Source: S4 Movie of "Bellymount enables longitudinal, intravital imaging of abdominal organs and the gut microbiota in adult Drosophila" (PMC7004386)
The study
The authors glue the ventrolateral abdomen of a live, intact adult female fly to a coverslip, gently compress it with a second coverslip, and image internal organs through the cuticle. The mounted fly sits in a 3D-printed holder through which humidified CO2 gas can be passed.

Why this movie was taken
It is a test of the CO2 supply during confocal imaging of the midgut. One fly is imaged continuously while CO2 is switched off (15 min intervals) and on (20 min intervals); text in the movie gives the CO2 state, including on black title cards. Genotype esg>LifeActGFP; ubi-his2av::mRFP. Red: all nuclei. Green: midgut stem cells and enteroblasts (an actin label driven by esg-Gal4). Single panel. Each frame is a projection of 25 confocal sections 3 µm apart, taking about 2 min to acquire; 41 stacks, 5 min apart, about 3.4 h in total. Some file frames are title cards or repeats. Scale bar 50 µm.

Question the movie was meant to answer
Does the image of the midgut and its cells differ between periods with CO2 off and on, and if so, how?

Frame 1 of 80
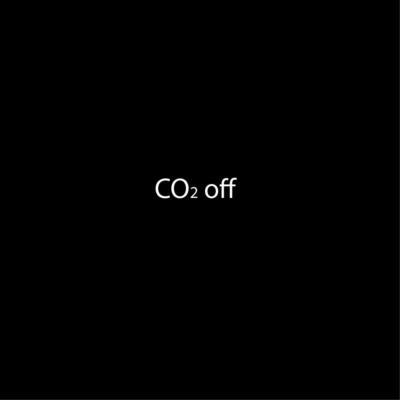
The adult fly midgut is a tube of epithelium one cell thick, built mostly from large, polyploid, absorptive enterocytes with scattered small enteroendocrine cells. Stem cells sit at its base and divide to renew themselves and produce enteroblasts, most of which mature into enterocytes. Here esg-Gal4 drives LifeActGFP in stem cells and enteroblasts, outlining their actin, while His2Av-mRFP marks every nucleus, so large enterocyte nuclei should stand apart from small progenitor ones.

Outside the epithelium lie circular and longitudinal visceral muscles, whose peristaltic contractions shift and squeeze the gut; in an awake fly, body-wall muscles and leg movements add further motion. CO2 enters through the spiracles and tracheae and anaesthetises flies; other work shows that it blocks glutamate receptors at the neuromuscular junction and slows the heart. The test is whether it also quiets the gut. Because each stack takes about 2 min, movement during the scan should smear or duplicate cells in the projection, making sharpness a readout of muscle activity rather than of cell health.

This title card shows no tissue and only announces that CO2 is off. The fly is therefore probably breathing without the anaesthetic and free to contract its muscles, but its gut's actual state remains unseen.

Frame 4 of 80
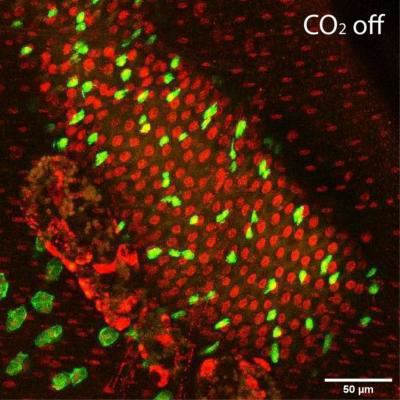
With CO2 off, the gut is moving only modestly during this scan: the enterocyte nuclei remain an evenly spaced sheet, with a few stretched or doubled. Several LifeAct-labelled progenitors have ragged, stepped edges, as expected if gut or body-wall muscles shifted them between optical sections. One stack cannot separate that from genuine actin-rich edges, so the CO2-on frames must decide.

The epithelium looks orderly. Progenitors sit singly or in close pairs among the enterocytes; pairs could be a stem cell with its enteroblast or two recent sisters, which this shared label cannot distinguish. Some taper into thin processes, which may be real protrusions, since progenitors elsewhere extend them along the gut base.

Outside the tube, small flattened nuclei probably belong to the body wall, and the large, rounded LifeAct-positive cells are too big for progenitors and are perhaps oenocytes. They could serve as a reference for separating body-wall movement from gut movement.

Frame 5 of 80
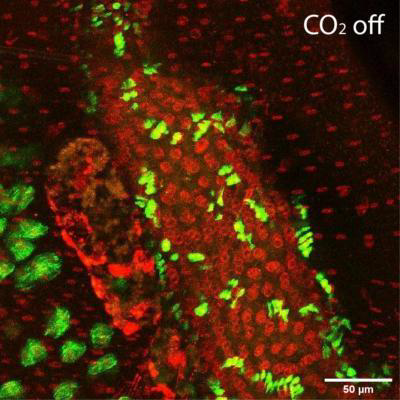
With CO2 still off, the gut is now contracting and sliding much more strongly during the scan. Several progenitors appear as rows of parallel slivers, probably the same cell caught at a new position in successive optical sections taken seconds apart. These rows are not new cells, since a 5 min step is too short for such a burst of division. They also support motion as the cause of the ragged edges seen earlier.

The whole tube has swung and narrowed in view, and its enterocyte nuclei have lost their even spacing. The small flattened nuclei outside stay comparatively sharp and near their places, so movement of internal organs dominates over movement of the whole fly. Visceral muscle is the likely motor, although abdominal pumping could also push the organs.

The large LifeAct-positive cells also shifted and doubled, so my suggested reference was poor: the flattened nuclei serve better, and the cells' identity as oenocytes remains uncertain.

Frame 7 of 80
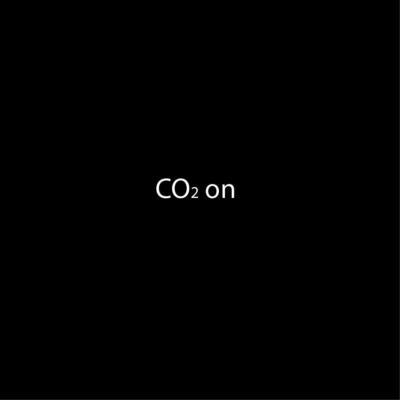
In the last CO2-off stack before this card, the gut partly settled and widened again without the anaesthetic. Its enterocyte nuclei returned to a regular sheet of discs, but many progenitors stayed ragged, split into two or three parallel pieces or joined into enlarged patches, so the organ was still sliding during the scan. The recovery of nuclear order within about 5 min supports reading the earlier disorder as motion rather than damage. The tube also came to lie differently, so it had probably relaxed, refilled or slid between scans, although its contents cannot be followed. The large LifeAct-positive cells shifted and look longer, so tissue outside the gut was still moving or being stretched.

Gut movement is therefore uneven with CO2 off, probably bouts of visceral muscle contraction separated by quieter, but not still, spells. One sharp stack under CO2 would prove little; the test is whether every stack stays sharp and the gut holds its position.

This card shows no tissue, only that CO2 is now on, so any response is still unseen.

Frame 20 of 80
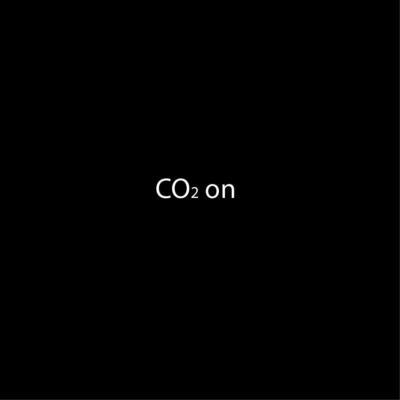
CO2 quieted the gut during its first on period, probably by stopping the muscles that move it, and the motion returned once the gas was off. Already in the first CO2-on stack the progenitors were compact and whole. The sheet slid about 13 µm before the second stack, then only about 5 and 2 µm over each following 5 min, so individual progenitors could be followed for the first time. Several keep their tapered ends, which are therefore real, whereas much of the earlier raggedness was motion.

With CO2 off again, the progenitors were ragged from the first stack, although the enterocyte nuclei were still evenly spaced. Quiet was thus lost within about 5 min. The gut then swung away from its path, exposing streaked nuclei of uncertain tissue beside it, perhaps muscle. Progenitors broke into parallel slivers, and their total footprint roughly doubled. By the last stack before this card some formed rows of several regularly spaced copies; with sections roughly 5 s apart, these record a sustained slide or stretch lasting tens of seconds rather than a single twitch. Neighbouring flattened nuclei stayed sharp, again pointing to visceral muscle or pumping of the internal organs.

This card announces CO2 on and shows no tissue.

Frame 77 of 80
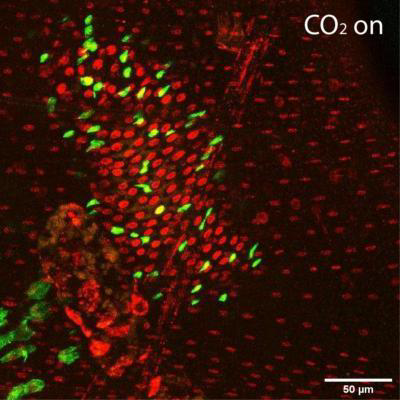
Switching CO2 on and off repeatedly stilled and released the gut, which strengthens the case that the gas itself suppresses its muscle activity. In four further off periods, progenitors again broke into slivers and the tube changed path between stacks. Twice the first off stack was still compact, as if the anaesthetic took minutes to wear off. In one off stack most of the gut vanished while body-wall nuclei remained, then returned by the next stack: it had sunk out of depth or the stack was incomplete.

In each on period the sheet usually shifted once more, then held, moving about 2–5 µm per 5 min. The first on stack was already compact in every period except the last, where progenitors formed long rows of slivers. By the next stack all were compact, and the sheet then drifted coherently by about 12 and 8 µm over the final 10 min.

A slender pair keeps its thin connection across the on periods, so some tapered processes are real. The gut's lower stretch receded as it quieted for the last time, probably by sliding or sinking, since it came back into view in earlier active bouts.

The adult midgut is innervated only at its two ends (PMC6138423), so block of motor synapses alone may not explain this; low oxygen or acidification may contribute.

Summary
The midgut is a one-cell-thick epithelium of enterocytes with progenitors at its base, wrapped in muscle that moves the whole sheet. Across six CO2-off and six CO2-on periods, the gut alternated between vigorous sliding and near stillness. With CO2 off it swung to new paths and progenitors broke into rows of slivers, while flattened nuclei outside the gut stayed comparatively sharp, placing most motion in the internal organs. With CO2 on, progenitors and nuclei became compact and the sheet came to hold its position in every period, including the last, at about 3.1–3.3 h, although its first stack was still smeared.

Visceral muscle is the likely motor, although abdominal pumping could contribute. CO2 probably suppresses this activity, by a mechanism the movie does not reveal. The epithelium kept its ordered enterocyte nuclei and a recognisable group of progenitors for more than 3 h, so the smearing reflected movement rather than visible damage. The gut nevertheless shifted, and less of its lower stretch was visible at the end.

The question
Yes, the periods differ, and reproducibly within this fly. With CO2 off, cells were usually stretched, doubled or sliced, the summed progenitor footprint was mostly 1.5–2 times that with CO2 on, and at most three of nine gut regions could be re-found in the next stack (frames 4–6, 17–19, 29–31, 41–43, 54–56, 67–70). With CO2 on, once settled, all nine could be re-found, and the sheet usually moved only about 2–5 µm relative to the body wall in 5 min (12 and 8 µm in the last period). The gut typically shifted once more, by about 5–14 µm or further, between the first and second on stacks. The change is not instantaneous: frame 74 was still smeared with CO2 on, and frames 54 and 67 were still compact with CO2 off. A sharp single stack is therefore not diagnostic; sustained position is. Frame 44 (CO2 off), with most of the gut missing, may be an incomplete stack or a gut sunk out of depth. One fly cannot establish how general the effect is.

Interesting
1. One constellation of progenitors in mid-gut, including a row of three and a slender pair, can be recognised in frames 4, 13, 25, 37, 50, 63 and 77, with no division evident in it. Two of its cells lay about 49 µm apart in the first on period and about 36 µm apart from the fourth onward. The sheet may shorten, as a gut losing tension or contents would, without cells changing neighbours. I am confident of the match; tilt or a changing viewing depth could mimic the packing. Tracking every nucleus in three dimensions would test both.

2. Quieting and waking have variable delays. Five of six first on stacks were already compact and the last was smeared; three later off periods began ragged and two began compact. In fly ovarian cells, pH falls within seconds of CO2 and recovers over several minutes (PMC11020609), so slow waking could reflect recovery from acidification, but gas delivery or the exact switching time could also explain it. Fast single-plane imaging during CO2, nitrogen and air switches, with a muscle calcium reporter, would separate these.

3. The large LifeAct-positive cells outside the gut looked rounded in frame 4 but elongated and jagged in frame 77. Their jagged outlines held nearly unchanged through the last three stacks, so they are probably a real change of shape, such as stretching, rather than motion. Their identity is uncertain; esg-Gal4 is reported absent from muscle and fat body (PMC11053112), which leaves oenocytes possible. Oenocyte markers would test this.

